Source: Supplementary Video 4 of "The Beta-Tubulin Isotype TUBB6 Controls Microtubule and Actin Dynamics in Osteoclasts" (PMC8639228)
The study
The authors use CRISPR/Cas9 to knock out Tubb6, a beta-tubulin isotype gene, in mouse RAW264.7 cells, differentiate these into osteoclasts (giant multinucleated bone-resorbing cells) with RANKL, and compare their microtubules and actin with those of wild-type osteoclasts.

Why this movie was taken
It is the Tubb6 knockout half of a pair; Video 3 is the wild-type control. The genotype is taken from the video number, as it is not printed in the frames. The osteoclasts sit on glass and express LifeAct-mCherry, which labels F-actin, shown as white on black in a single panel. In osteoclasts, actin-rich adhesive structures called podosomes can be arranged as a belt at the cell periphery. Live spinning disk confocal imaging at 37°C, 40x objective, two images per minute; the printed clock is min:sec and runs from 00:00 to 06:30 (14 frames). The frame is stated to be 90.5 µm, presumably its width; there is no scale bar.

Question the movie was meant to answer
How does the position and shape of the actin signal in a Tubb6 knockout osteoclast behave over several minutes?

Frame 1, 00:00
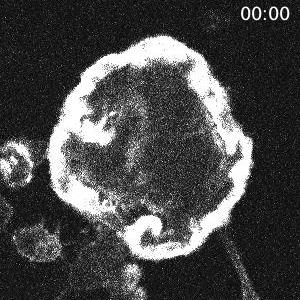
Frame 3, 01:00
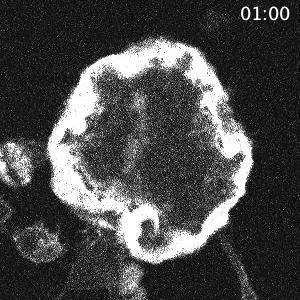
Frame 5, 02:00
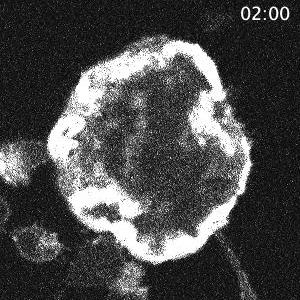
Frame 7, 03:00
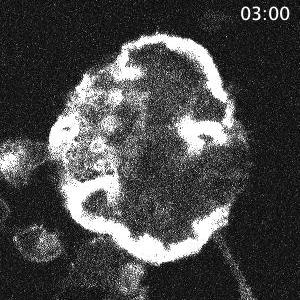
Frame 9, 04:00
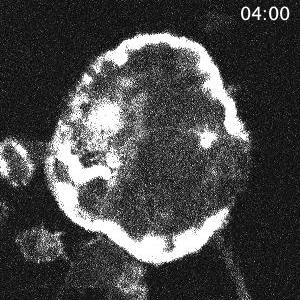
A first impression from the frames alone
A small neighbour seems to switch its F-actin between ring and filled states about twice, with a recurrence time of roughly 3.5 min. Seen: the neighbour has a bright actin ring with a darker centre at 00:00-00:30, becomes patchy at 01:00 and a diffuse filled patch from 01:30 to 03:00. A ring is back from 03:30 to 04:30, and the cell is diffuse again from 05:00 to the end. The notes mention the neighbours only as dim. Known: podosome clusters and rings turn over in minutes. Inference: this small cell may run a repetitive assembly-collapse cycle on a timescale similar to the large cell's, which would make the instability a property of the podosome machinery rather than of giant size or a long belt. Its first collapse and recovery coincide roughly with loss (01:30-03:00) and rebuilding (03:30-05:00) of the adjacent left flank, but the second collapse does not, so coupling between the cells is only a guess. Under two cycles are visible and the cell is cut by the field border.

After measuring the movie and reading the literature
Small cell's actin ring collapses, returns, collapses again
One small cell beside a giant osteoclast loses its ring of actin to a central cloud, rebuilds the ring at its edge within about three minutes and loses it again; similar recurring actin rings are already described in related macrophages.

The tests that would decide the mechanism cannot be run on this movie: there is no z-stack, no sampling faster than 30 s, no longer record and no usable wild-type small cell. What follows concerns one cell.

That cell lies at the left flank of the Tubb6-knockout osteoclast and is cut by the field border. Its actin goes from ring to central cloud, back to ring, then to a filled state. The rim-to-core log ratio runs from 0.70 to -0.77, back to 0.57 and down to -0.48, against noise near 0.05. This is two collapses and one recovery. The return time of 3.5-4 min therefore rests on one interval, and the second filled state is weaker.

I first read both collapses as inward-moving bands. A stricter test asked whether each intermediate profile is just a blend of the frames around it. In the first collapse it is not: there is excess actin at mid-radius for 7 of 9 assumed centres. In the second, one frame passes for 5 of 9 centres and the next for none. Inward movement is thus supported once and only suggested the second time. The new ring appears at the rim while the old centre is still present, with no resolved outward travel.

Background and footprint are steady. Two other small cells drift in the same measure, one also dimming, but neither switches back and forth. Whole-field artefacts are unlikely; vertical movement of this cell alone is not excluded.

The wider interpretation is undecided. Podosomes are not resolved, so ring and ruffle cannot be separated. The large belt and the adjacent flank show no rebound at this interval, which speaks against a shared timescale. Correlation with the flank is 0.71 early and 0.40 late, and one of 13 circular shifts does as well, so coupling is not established. Nothing links the event to Tubb6.

The paper measures the large belt and single podosomes. Figure 4A and Supplementary Figure 4A include this neighbour without comment; Figure 1D and Supplementary Figure 1B concern fixed podosome rings. The nearest precedent I opened is a review reporting 10-µm actin rings oscillating every 166 s in RAW264.7 cells on IgG. Confined fibroblast ruffles also recur and close inward. The event is real, but most likely an ordinary member of this family, and of modest interest.

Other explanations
1. Ventral podosome ring or wave (about 0.40, within the class). For: fixed podosome rings of roughly this size in Figure 1D; RAW rings oscillate at 166 s. Against: no resolved podosomes, no resolved expansion.
2. Circular dorsal ruffle closing (about 0.25, within the class). For: recurrence and inward closure in confined areas. Against: the ring lies in the plane that shows the adhesive belt, which is only indirect evidence.
3. This cell alone moving vertically through the section (about 0.25). For: the filled state is diffuse, and the other two small cells also drift in rim/core. Against: stable footprint, and centre and new rim together at frames 1 and 8. Not excluded without z.
4. Fading at the rim and brightening at the centre, without movement. Disfavoured for the first collapse, still open for the second.
5. Whole-field focus or display artefact (about 0.03). Background is constant and the cells change on different schedules.
6. Unrelated rearrangements rather than a cycle (about 0.4, can coexist with 1 or 2): one return interval only.
7. Coupling to the large cell (about 0.1). r=0.60 at lag 0 and 0.75 with the neighbour leading by 30 s; 1 of 13 circular shifts does as well, and r is 0.71 in frames 1-9 but 0.40 in frames 9-14, where the flank stays bright.

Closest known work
Nearest: PMC12111861 (review, passages opened), reporting Masters et al. 2016: RAW264.7 cells on IgG glass, 10% with actin rings about 10 µm wide that expand and contract with a 166-s period. Same: cell line, size, minutes-scale recurrence. Differs: IgG, resolved expansion, no RANKL or knockout. It also cites podosome-rosette expansion and shrinkage periods of 4 and 2 min. Those primary papers were not opened.
PMC4289068 (passages opened): confined fibroblast dorsal ruffles reappear periodically and close inward. Differs: cell type and dorsal membrane.
PMC5550915 (passages opened): RAW-derived osteoclast podosome rings and clusters show only occasional directional actin flow; travelling waves are also noted. No whole-ring recurrence in passages read.
PMC12509757 (passages opened): same laboratory, Arhgap10 knockout; unstable large-cell rings, 2-min intervals, no small-cell cycling in passages read.
PMC10202956 and PMC5481797 (abstracts only): podosome-cluster waves; dorsal ruffles as actin fronts.
Left as new: the event in one small cell of a RANKL-treated Tubb6-knockout culture.

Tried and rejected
Two regular inward waves with a speed: withdrawn after the mixing test, which supports 1 of 2 collapses. A shared timescale with the large belt: no rebound in either unwrapping or in the flank. Coupling to the flank: weak, lost in the second half. Focus drift: the two other small cells drift but do not switch. Wild-type neighbours: cut and saturated. The segmentation in a check filled the whole window and was discarded.

